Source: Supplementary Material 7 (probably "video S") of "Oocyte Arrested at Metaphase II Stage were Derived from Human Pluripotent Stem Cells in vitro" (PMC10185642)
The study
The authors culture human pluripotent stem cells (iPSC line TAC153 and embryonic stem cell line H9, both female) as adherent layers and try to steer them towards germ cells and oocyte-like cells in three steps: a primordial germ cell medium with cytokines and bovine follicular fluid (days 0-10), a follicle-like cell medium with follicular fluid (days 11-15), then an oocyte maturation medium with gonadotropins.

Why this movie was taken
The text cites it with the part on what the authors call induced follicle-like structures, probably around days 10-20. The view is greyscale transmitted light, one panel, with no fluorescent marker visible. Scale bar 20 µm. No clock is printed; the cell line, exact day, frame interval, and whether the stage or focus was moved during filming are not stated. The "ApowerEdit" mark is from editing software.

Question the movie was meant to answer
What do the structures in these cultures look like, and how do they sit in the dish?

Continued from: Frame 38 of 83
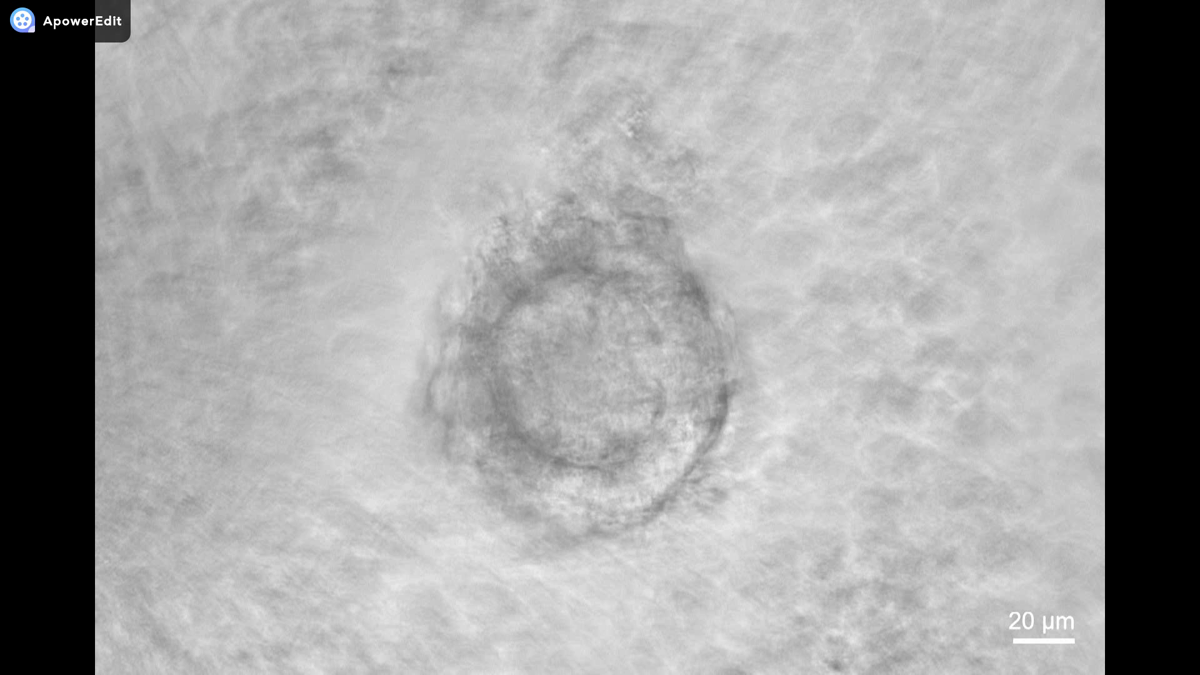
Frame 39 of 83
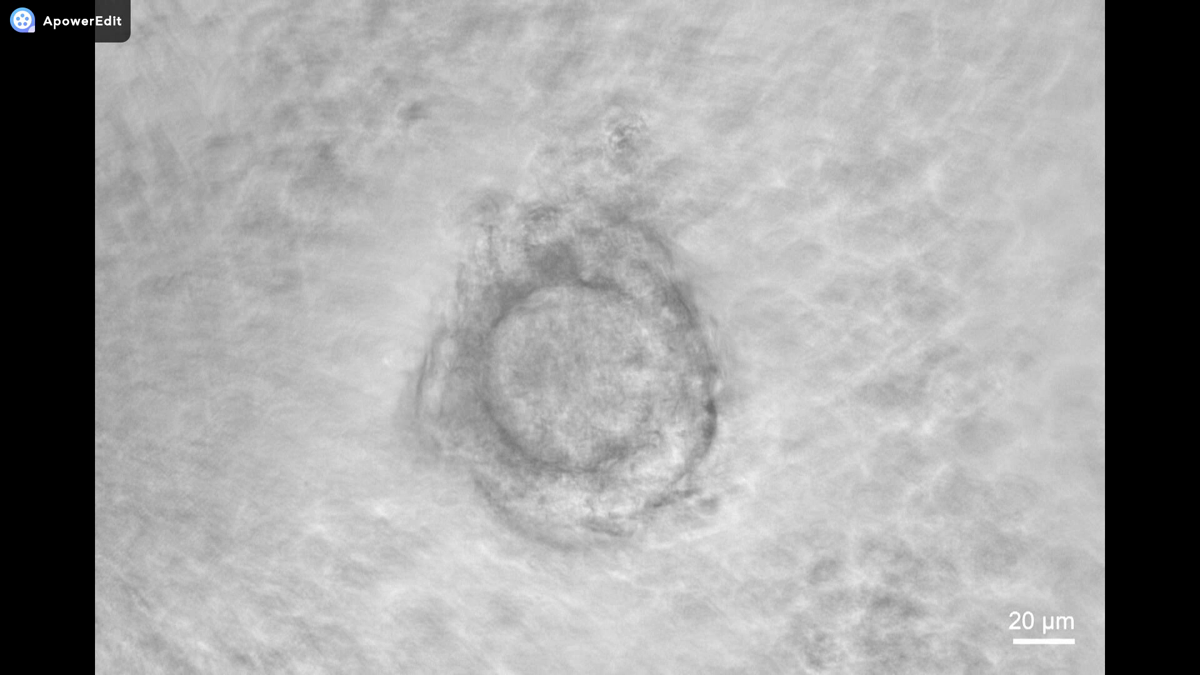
The body most likely comes into view at another depth: in one step, body and layer change texture together and shift unevenly by a few micrometres, so I would not read this as contraction or migration.

The core's border is now sharp around the thick-rind side, bottom and top, tracing a smooth circle about 60 µm across. Its roundness inside an uneven rind suggests that the core has its own surface tension or internal pressure. An oocyte's cortex could provide that, but so could a fluid-filled cyst. The border fades toward the thin flank, and the short dark curve there is nearly gone, consistent with a focus effect. No nucleus or zona is resolved.

Rounded profiles of about 10-15 µm stand at the upper end, probably rind cells, while the lobe's pale compartments look narrower, as flattened cells or gaps might. Part of the granular patch beyond the tapered end now resolves into a speckled cluster about 13 µm wide, resembling a dying cell or debris more than a bridge.

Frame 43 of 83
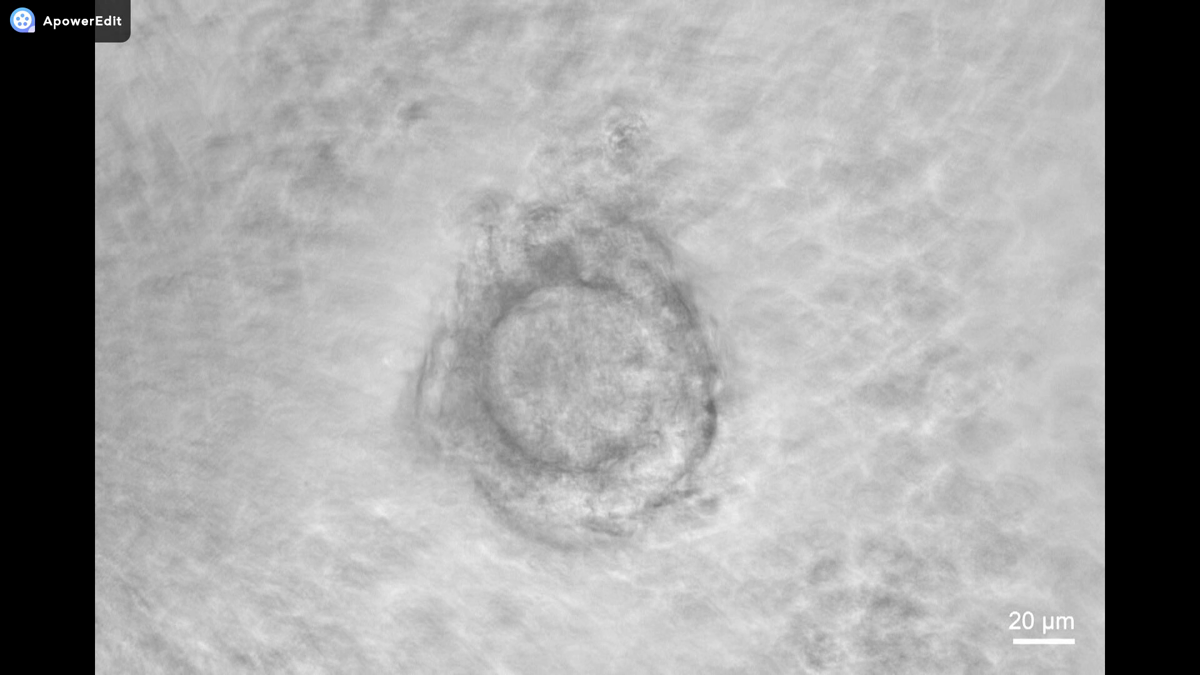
The body and the surrounding layer show no visible change: the round core border, the lobe, the rounded profiles at the upper end and the speckled cluster beyond it all hold their form and place. Since fine texture also repeats, this is probably one held focal level, so it cannot show whether the cells are quiescent or whether the speckled cluster is dead.

This level does hint that the layer around the body is not uniform. Beyond the thin flank, blurred rounded or polygonal outlines of roughly 15-25 µm form a mesh, as packed epithelial-like cells might. Below and beyond the thick-rind flank, the texture is finely streaked, perhaps from elongated, stromal-like cells or aligned matrix. Mixed cell types would be unsurprising in a differentiating pluripotent culture, but uneven focus across a sloping layer could produce the same contrast. The core's identity stays open.

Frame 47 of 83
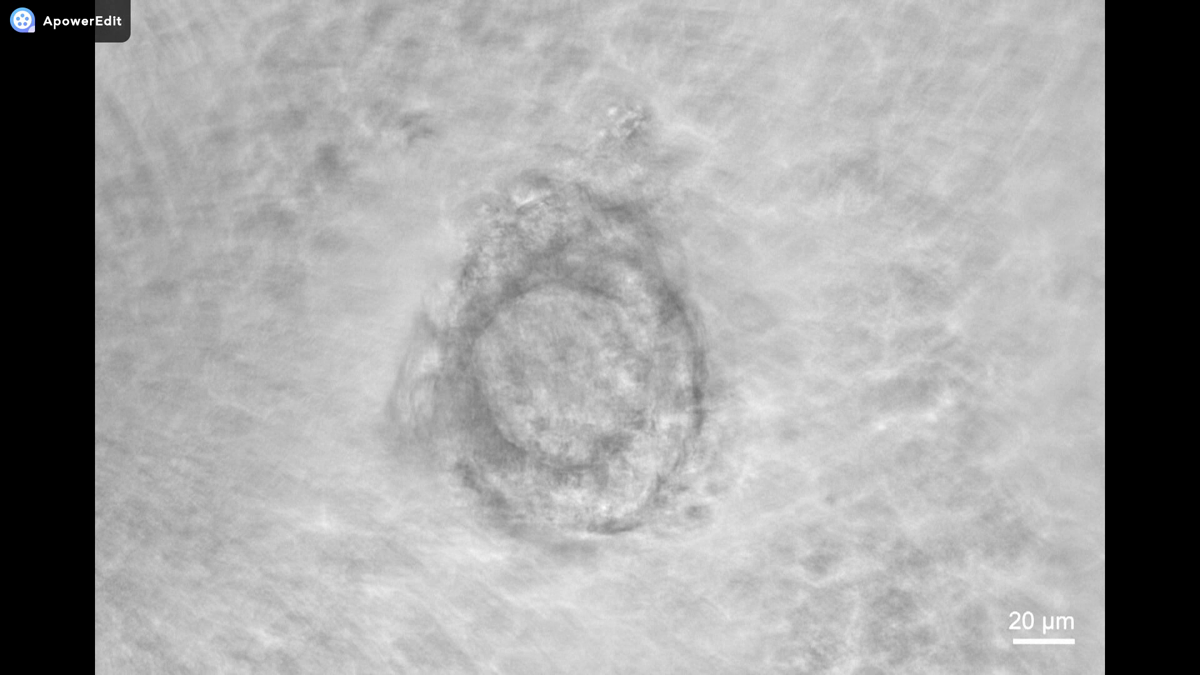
The body is probably seen at two further depths: body and layer change together in one step, hold, then change again, with nothing that reads as cells moving. The body's outer margin on the thin flank lies about 3 µm closer to the thick-rind side after the second step, while dark patches in the layer hardly shift, so the body may lean or narrow with depth.

The core now looks coarsely mottled, with pale patches of about 5-10 µm toward the thin flank. They could be small cells or cytoplasmic inclusions, but rind cells above or below would look similar. This weakens my lean toward a single large cell or an empty lumen over a cell mass. The border is also broader and less regular than the earlier smooth circle, so the case for surface tension or internal pressure is less secure.

The tapered end becomes a granular dome reaching toward the speckled cluster, but a continuous cellular bridge is still not resolved. No nucleus or zona appears.

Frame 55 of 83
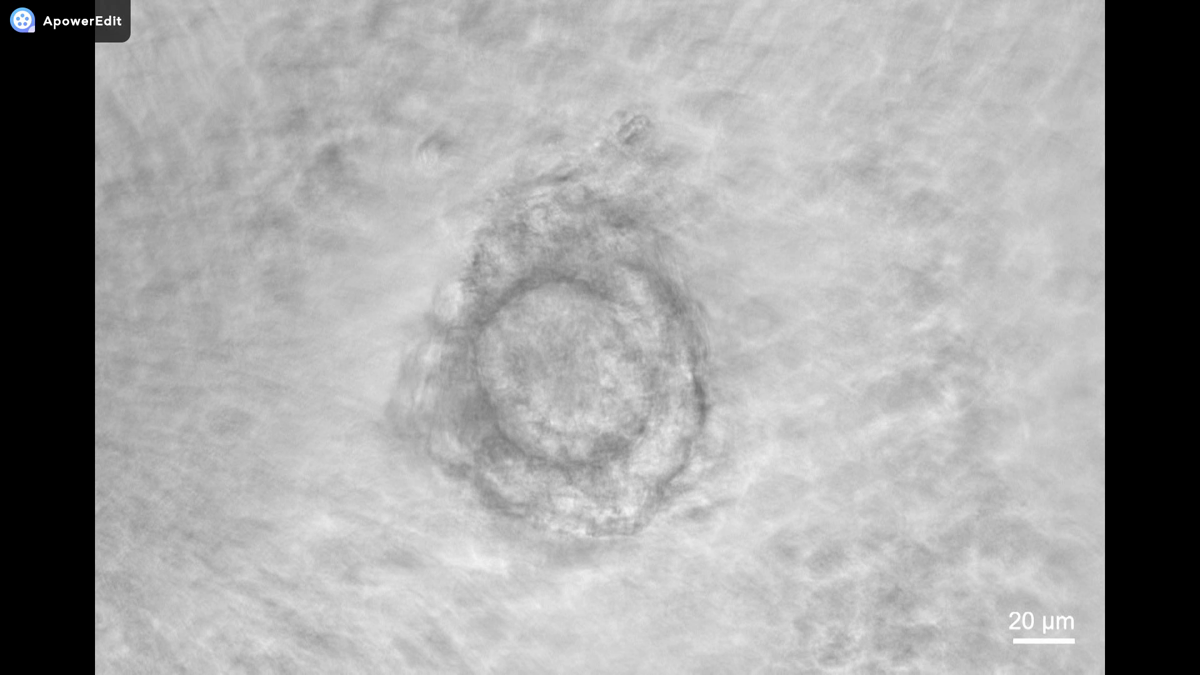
The core now appears enclosed on all sides, with its border closing into a nearly complete ring about 56-60 µm across. After holding, the body and the surrounding layer change together in one step and hold again, most likely a new focal level rather than cell rearrangement. The ring's return suggests that the irregular border at frame 47 was largely a depth effect, so a core shaped by its own tension or pressure remains plausible.

Between the ring and the thin flank's outer margin lies a pale band up to about 17 µm wide, probably a layer of rind cells, though a fluid-filled cleft could look similar. The core's mottling is finer, but pale patches persist toward that flank, so a cell mass is still possible.

At the tapered end, fine streaks run toward the speckled cluster, now a compact profile about 10 µm wide. This modestly favours a strand of cells or matrix linking them, although overlap is possible. No nucleus or zona is resolved.

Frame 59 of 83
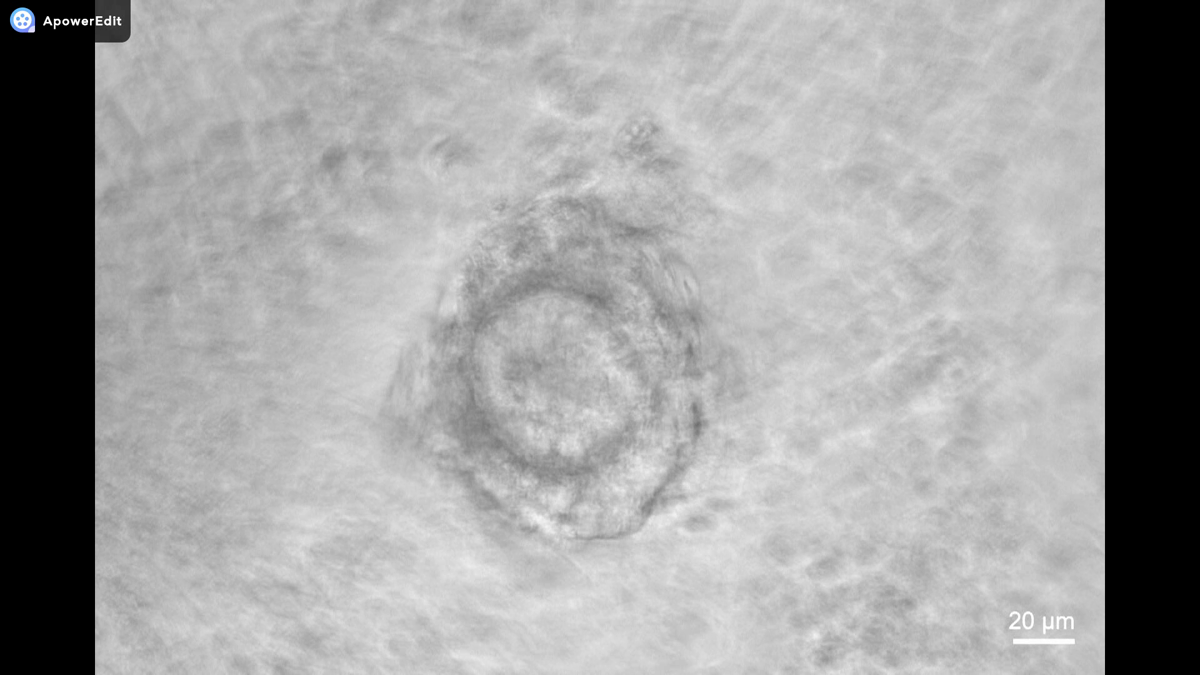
The rind appears to include flattened cells as well as rounded ones. Body and layer change together in one early step and then hold, most likely another focal level, with no cell behaviour to report. On the upper thin flank, narrow lens-shaped profiles about 5 by 12-15 µm lie along the margin, one with a small dark spot. They resemble cells stretched over a curved surface, as squamous granulosa, stromal or cyst-lining cells would be, though folds are possible. The lower margin is now a smooth, sharp bulge about 25 µm wide.

The pale band beside the core on the thin flank has become granular and streaked, which favours cells over a fluid-filled cleft.

The core's border is broader and softer, with a pale zone inside it around a vague darker centre. Defocus could produce that zone, so it is neither a zona nor a nucleus.

The streaks toward the speckled cluster no longer form a visible strand, so their link remains unproven.

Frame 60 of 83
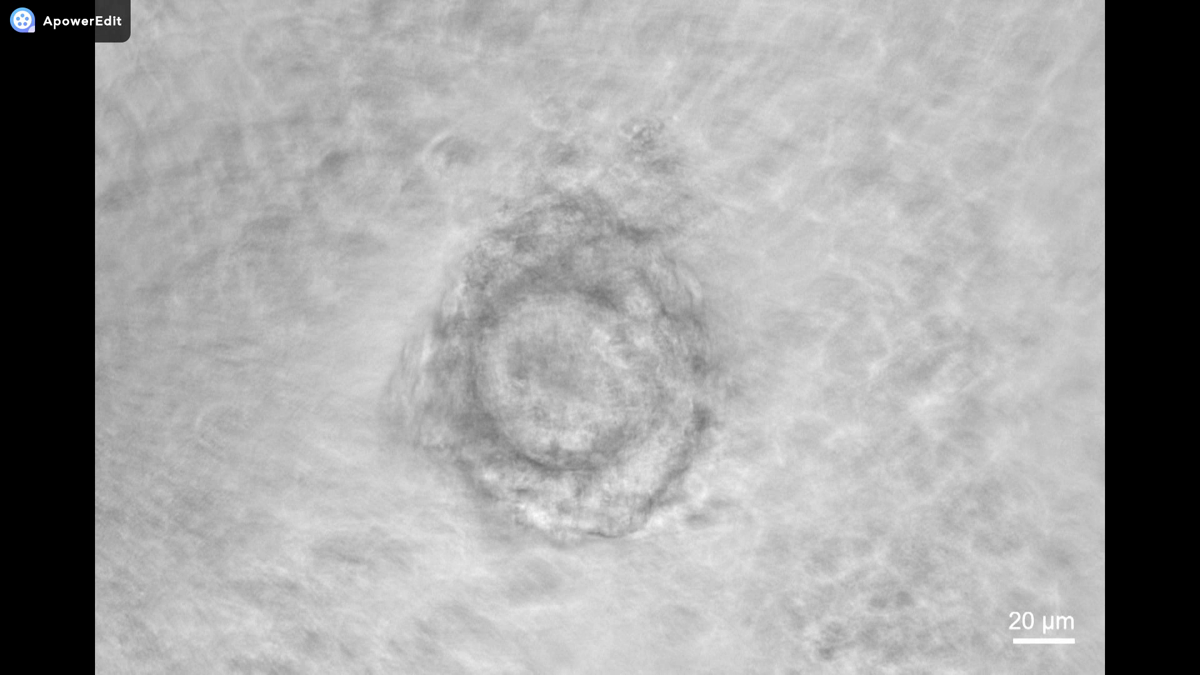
The body probably comes into view at another depth: body and layer change together in one step, with no sign of cell movement. Oval outlines about 15-20 µm across are slightly clearer in the cells beyond the body's lower margin, but most of the surrounding layer is no sharper, so this level cannot be placed at the body's attachment to the dish. The body's smooth lower bulge becomes rough and indistinct. Fine streaks fan from the thick-rind lobe like a skirt, perhaps stretched cells anchoring the body, though folds or overlap remain possible.

The core's border stays firm on the thick-rind side and below but dissolves toward the thin flank, where granular material grades into the rind. The closed ring therefore does not hold at every depth. A rounded profile about 8-9 µm wide beside the core's upper thin-flank edge is probably a rind cell, next to the persisting lens-shaped profile.

The vague darker centre also persists, but without an envelope or nucleolus it could equally be overlying cells. No zona is resolved.

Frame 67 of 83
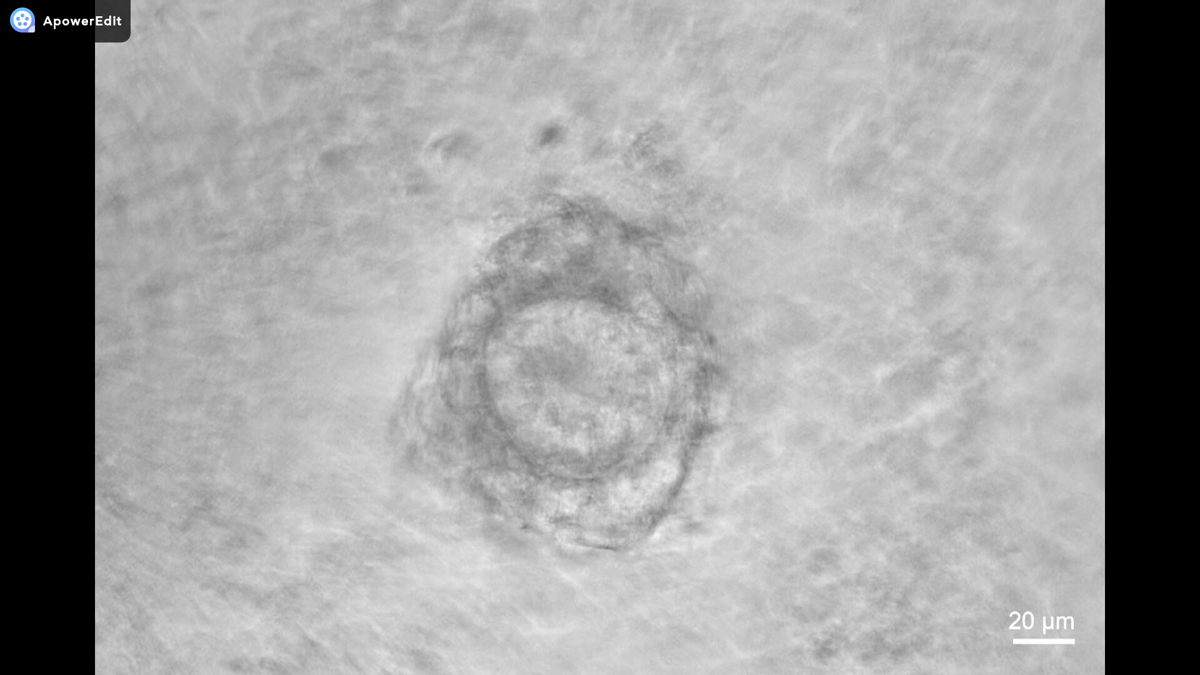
The core again looks fully enclosed within the focal plane. After a hold, body and layer change together in one step and hold again, with nothing that reads as cell behaviour. A sharp, nearly circular border about 60 µm across replaces the edge that dissolved on the thin flank. The core is no wider than at earlier levels, where it reached about 65 µm, so this is a better-focused rim rather than clearly its widest plane.

Along the thin flank and below, the border looks double, its lines roughly 5-8 µm apart. A flattened inner rind layer, a thin matrix coat or a defocus fringe could cause this, so it does not establish a zona.

The core's darker centre persists in the same place, so it may be internal. A human germinal vesicle usually looks clear with a prominent nucleolus, so this diffuse patch fits poorly; clumped cytoplasm or overlying cells remain possible.

Pale rounded compartments about 10-15 µm wide reappear at the tapered end and thick-rind flank, supporting a multicellular rind. A compact dark profile about 10 µm wide comes into focus some 20 µm beyond the tapered end, between the speckled cluster and a larger oval one. These could be cells in the surrounding culture, or shed and dying cells.

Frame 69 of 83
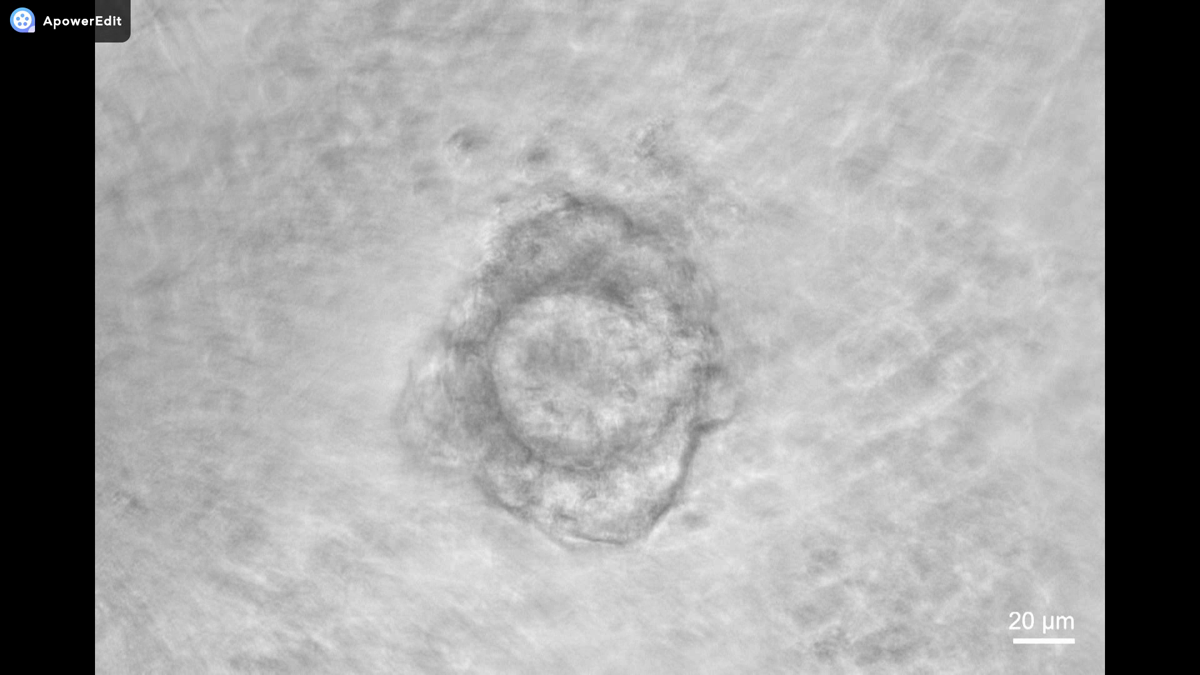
The body is probably seen at another depth: it holds, then body and layer change together in the last step, so I would not read the altered outlines as cells reshaping.

The core's darker centre persists in nearly the same place, now a rounder patch about 17-22 µm wide. Persistence across levels favours something inside the core. That size would suit a human germinal vesicle, but its granular texture and lack of an envelope or nucleolus do not, so clumped cytoplasm or a cell cluster fits at least as well.

The double line on the core's thin flank has gone, and the border there grades into granular rind, further weakening the idea of a matrix coat around the core.

The lower rind has a sharp, continuous margin again, ending on the thin flank at a notch beside a pale bulge about 10 µm wide. This is probably a boundary between rind cells, though a fold could look the same. The core's identity stays open.

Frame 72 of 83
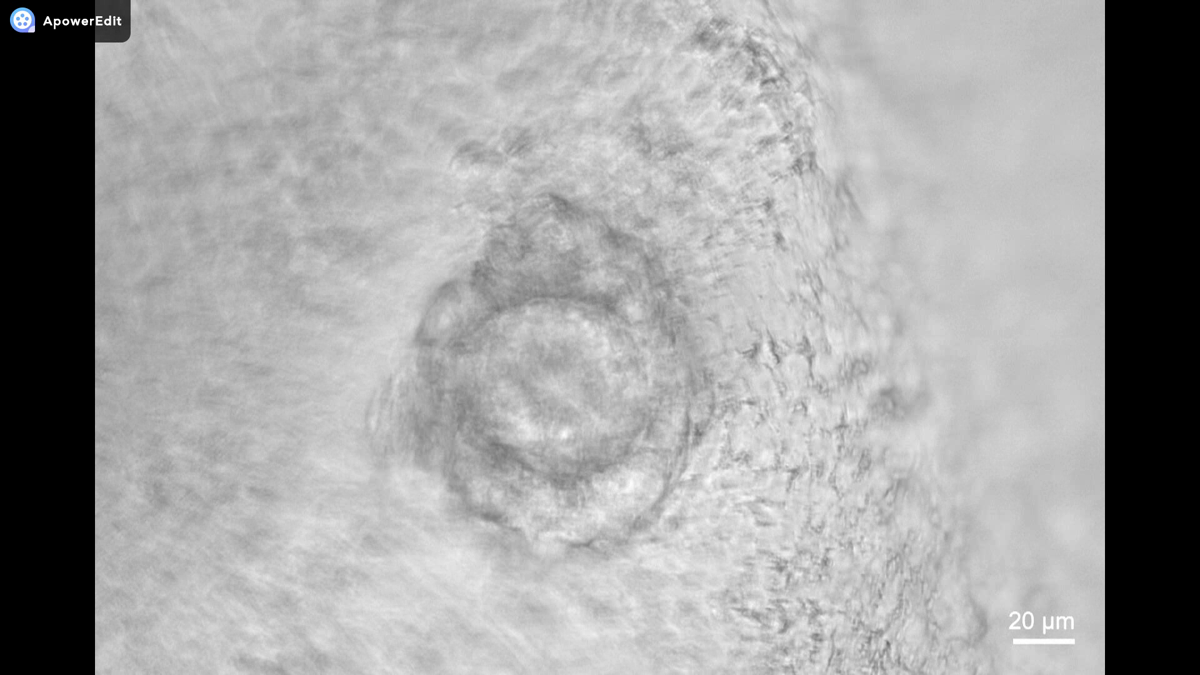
The body appears to sit beside a steep edge or slope of the culture rather than on a flat layer. After an unchanged hold, one abrupt step brings into focus a band of short, rough ridges about 60 µm wide, starting almost at the thin flank, with a nearly featureless area beyond. A folded or wrinkled cell and matrix sheet crossing the focal plane could look like this. The earlier mesh of cells beyond that flank is probably now far out of focus, so I cannot call it bare dish. The sheet could also have retracted during a gap in filming, but nothing shows it moving.

A pale oval profile about 10 by 15 µm bulges from the upper thick-rind flank, and fine concentric lines on the thin flank suggest flattened cells, or folds.

The core's dark patch is fainter and now lies nearer the core's centre, so my reading of it as something fixed inside the core is weaker. No nucleus or zona is resolved.

